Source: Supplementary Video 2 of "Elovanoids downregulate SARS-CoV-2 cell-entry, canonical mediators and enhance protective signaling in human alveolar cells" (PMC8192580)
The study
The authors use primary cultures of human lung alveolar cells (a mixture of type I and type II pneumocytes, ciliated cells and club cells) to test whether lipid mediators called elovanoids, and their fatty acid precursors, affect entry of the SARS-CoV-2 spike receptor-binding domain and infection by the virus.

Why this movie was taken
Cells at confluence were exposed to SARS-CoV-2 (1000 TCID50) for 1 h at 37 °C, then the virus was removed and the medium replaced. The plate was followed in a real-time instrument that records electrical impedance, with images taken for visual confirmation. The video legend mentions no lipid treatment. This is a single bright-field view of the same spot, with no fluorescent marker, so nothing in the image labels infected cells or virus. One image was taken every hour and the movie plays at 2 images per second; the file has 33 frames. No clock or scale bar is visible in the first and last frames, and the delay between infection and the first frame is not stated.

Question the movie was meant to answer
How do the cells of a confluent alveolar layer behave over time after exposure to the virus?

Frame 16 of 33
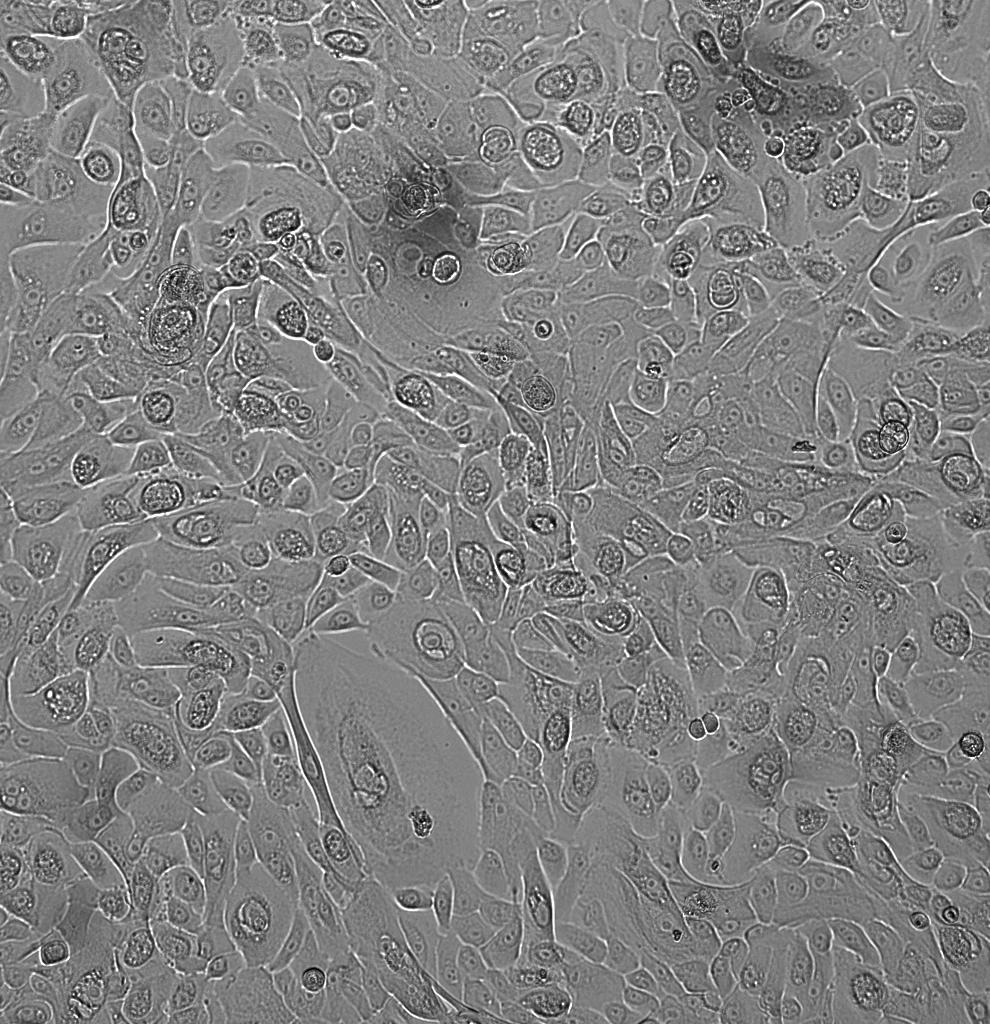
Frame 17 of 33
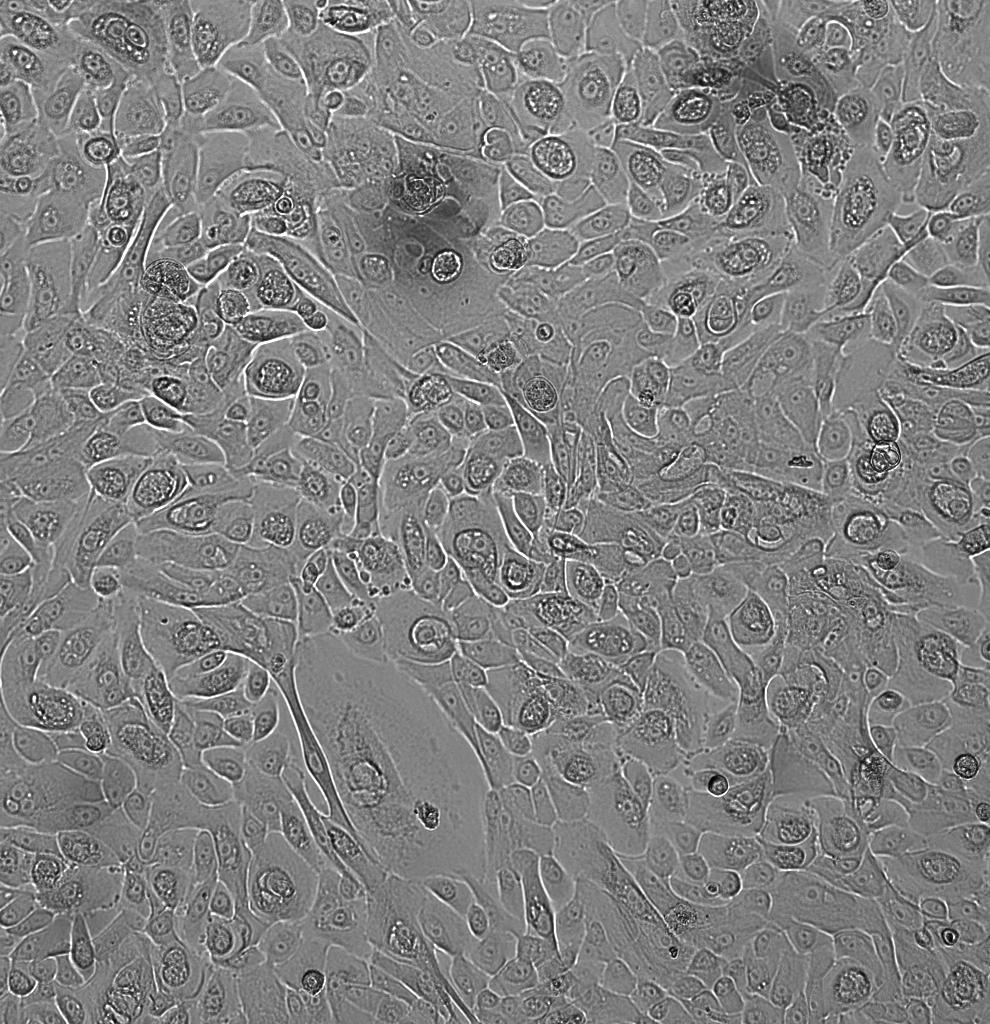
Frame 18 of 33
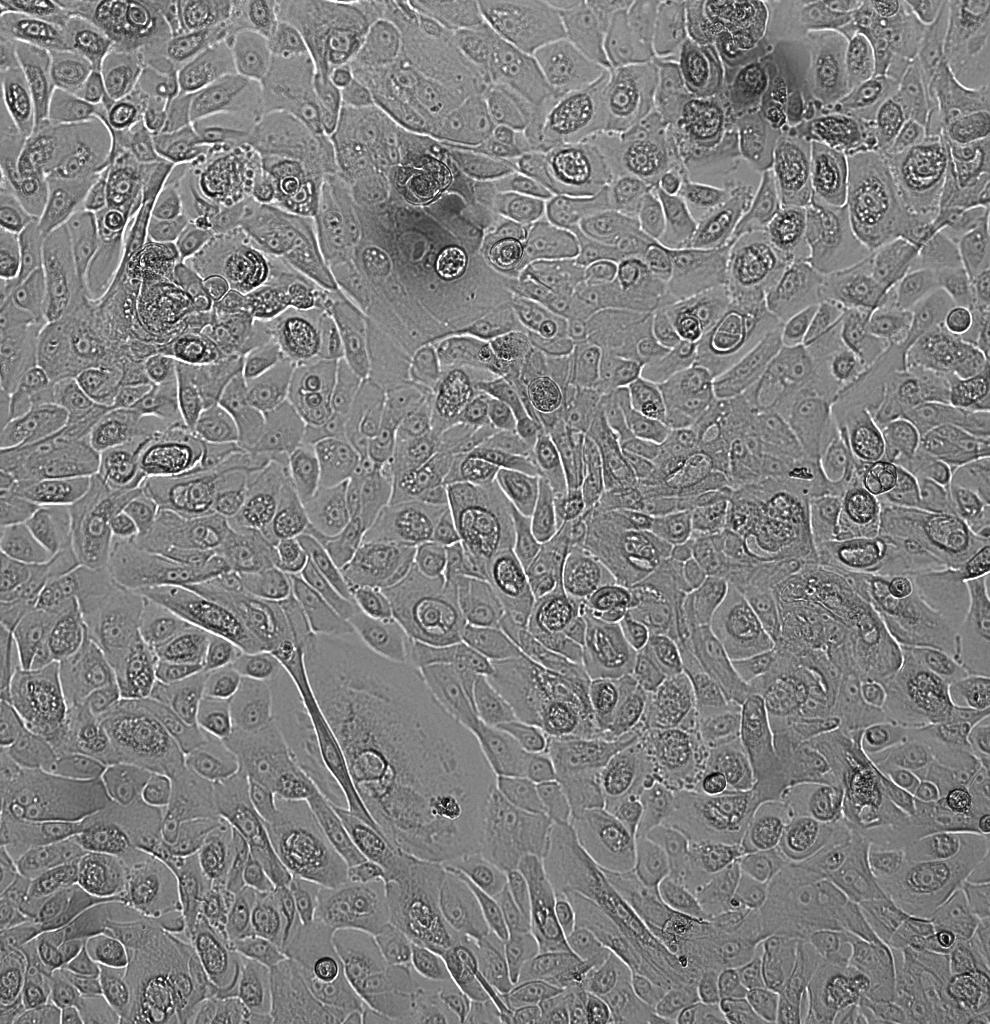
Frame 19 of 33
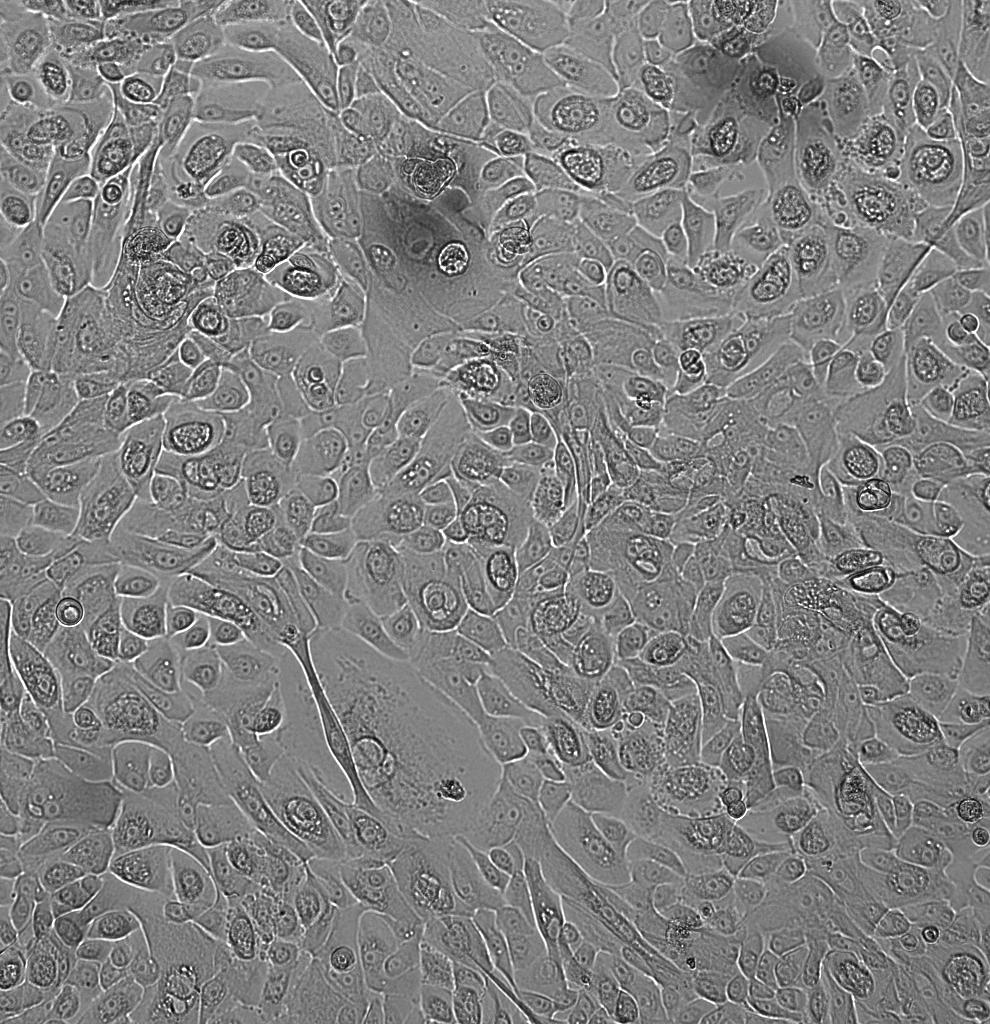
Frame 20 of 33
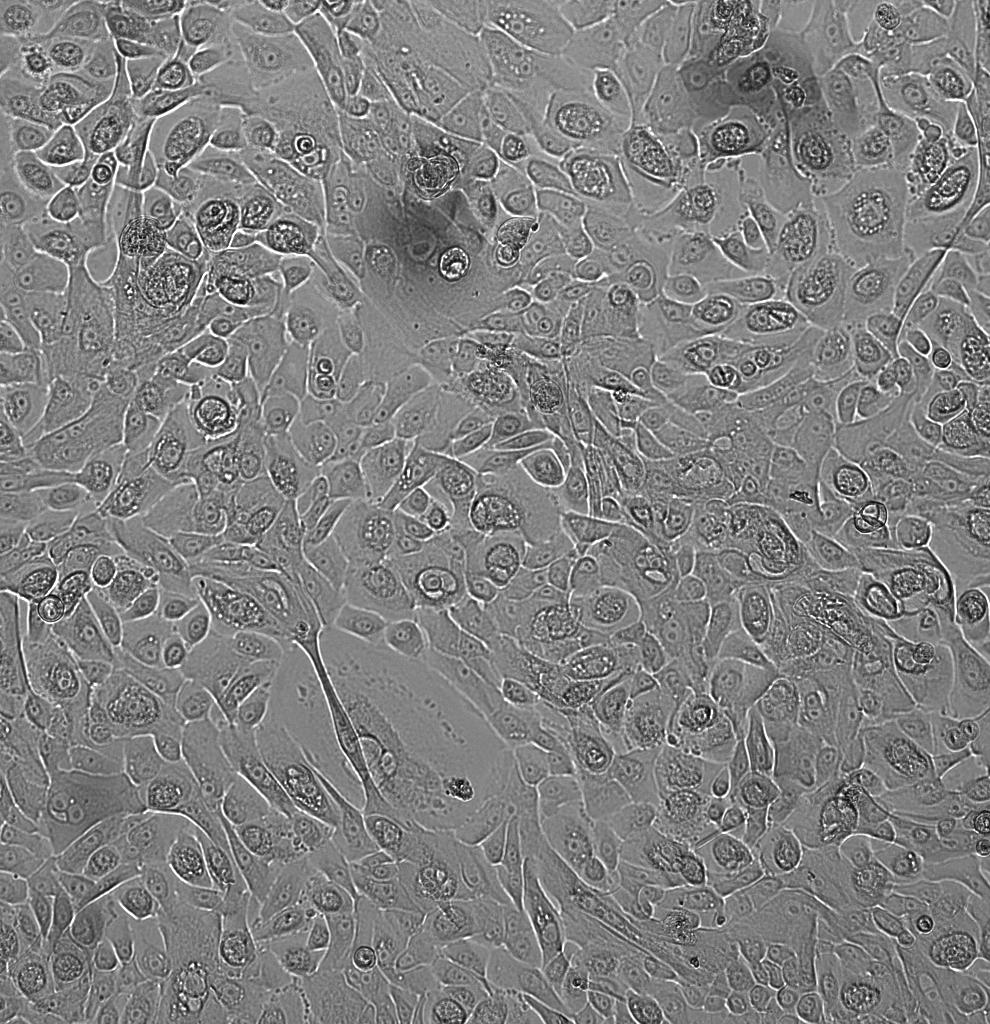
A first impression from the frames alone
Long-lived debris records a directional tissue flow that passes a stationary region and then nearly stops. Seen: a pair of touching dark spheres, followable from about frame 17 to frame 33, is carried toward the top of the field by roughly two fifths of the close-up height between frames 19 and 28, then barely advances. The granular cap, a separate body, rises by roughly a third of the close-up height between frames 16 and 28 and then slows. Over the same hours the granular fragments beside the pale smooth area rise only slightly, so this is not stage drift. Distances are by-eye estimates from the contact sheets. Inference: small cells flow as a band past a slow or anchored region, so the sheet is sheared rather than shuffling at random, and the flow fades late. The notes describe neighbourhood drift and faster mid-movie movement, but not this shared direction, the stationary flank or the timing of the arrest. Virus is not needed to explain it; unjamming and rejamming are known in other epithelia.

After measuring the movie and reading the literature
Virus-exposed lung cell sheet shears, then slows
In one field of lung cells exposed to SARS-CoV-2, the confluent sheet sped up for several hours, with cells on the left moving up while cells on the right moved down, and then slowed again; nothing here shows that the virus caused it.

What cannot be tested comes first. There is one virus-exposed field, no mock movie, no infection marker and no impedance trace, so the cause of what follows is unknown, and jamming was not measured.

The first reader followed a dark two-sphere body. It is a single object in 17 of 17 frames, carried 187 px up the image between frames 19 and 28, then halted. It lies inside the outline of a living cell, so it is a passenger, not loose debris. A granular cap and the large cell under it rose in the same hours, while fragments beside the pale area stayed put until about frame 26.

Velocity maps show that the tissue moved too. Over frames 11-25 the left side moved up in 68 of 74 scored windows and the right side down in 40 of 49; with non-overlapping windows, 18 of 21 and 10 of 10. Fixed smudges exclude stage drift. Clockwise curl is positive in 31 of 32 frame pairs and peaks in frames 12-17 (p 0.002 against a null that keeps spatial correlation), with weaker support later (p 0.03-0.035). Speed rose from about 4 to 16 px/h and returned to 4. At the peak only about a fifth of windows are reliable.

Several results narrow the first reading. The flow is two-sided, not one band. The still region is local: in the whole middle third, 33 windows went up, 22 down and only 17 of 72 stayed within 3 px/h. It is not anchored, since it moved at about 19 px/h in frames 24-28 and still at 8 when the pair had stopped. Rotation holds for about frames 7-17; afterwards the pattern is mostly shear with some convergence, and a weak curl is present from the start.

The one other movie, lipid-treated with no virus mentioned, shows a smaller rise in speed and a marginal curl (37 of 75 pairs positive overall; p 0.02-0.12). On matched windows the infected field is 2.4 times faster with 4.6 times the curl. Lipid, well, density and delay all differ, so this neither shows nor excludes a viral effect. The peak precedes the cell lift-off that the authors describe.

The paper reports gap filling and unchanged impedance only (Figs 1-3). The nearest paper opened, PMC7542457, already shows packs and swirls in confluent primary airway cells. What remains new is one described case. Mock and infected wells of the same plate would decide it.

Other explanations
(a) Stage drift: rejected; opposite flows coexist and smudges jitter by only a few px.
(b) Object swaps: rejected for the pair (17 of 17 frames); cap and fragments followed by eye only.
(c) One host cell crawling on its own: unlikely as the whole story (0.1); left windows go the same way in 68 of 74. Right of the pair they do not.
(d) False PIV matches: unlikely; 1.5% on flipped images, known shifts to 35 px recovered. Dust locking in the pale area is possible.
(e) Random correlated swirl of an ordinary fluid sheet: p 0.002 at peak, 0.03-0.035 later, uncorrected for six periods, so the large-scale pattern is firm only in f7-17. Spontaneous swirls need no special cause; about 0.2 that this alone, with no trigger, explains it.
(f) Virus raises motility: on matched windows the infected field is 2.4 times faster (10.5 against 4.3 px/h) with 4.6 times the curl (0.047 against 0.010), less than unmatched peaks suggest. Lipid, well, density and delay all differ. About 0.15; untested.
(g) Gap filling after cell loss: the f27-28 lift-off follows the peak, so cannot drive it; earlier losses not counted. About 0.15, including convergence towards unseen losses.
(h) A large flat cell pins the slow zone: outline not established and the flank moves later; about 0.2 as a contributor.

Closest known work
Nearest, passages opened: PMC7542457: confluent primary human bronchial cells leave a jammed state after compression and move in packs and swirls with the barrier kept. Same: confluent primary airway-type cells moving together. Differs: compression trigger, speed kept to 72 h, no virus, replicated donors.
PMC7075903 (passages): confluent corneal cells on plastic show swirl-like velocity correlations by PIV without a cue; differs: persistent motility model, no rise and fall.
PMC7026004 (passages): radiation speeds up bronchial layers with the barrier kept; differs: insult.
PMC13213797 (abstract only): airway basal cells jam while differentiating. PMC8285531 (abstract only): SARS-CoV-2 in bronchial epithelium, cilia and junctions.
Left as new: only the description of a transient opposed flow in one virus-exposed primary lung cell field. Searches 24, 28, 29 and 34 listed no such report, but cover only titles and abstracts of open papers.

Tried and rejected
Whole-frame registration failed mid-movie because the cells themselves move; smudges used instead. First PIV run gave no output, rewritten. The tracker lost the pair at f27-28 and never locked on to the fragments.
Withdrawn from the first draft: the plain shuffle null, which ignores spatial correlation and overstated significance, replaced by; 'four times the speed, ten times the curl', reduced to 2.4 and 4.6 times on matched windows; a nearly still middle zone across the field (17 of 72 windows); a swirl lasting the whole pulse; a clear same-sense swirl in the lipid movie (marginal).
Rejected: one rigid vortex, as the stagnation point wanders between periods; whole-sheet arrest at frame 28, as the middle region still moves 10-12 px/h.

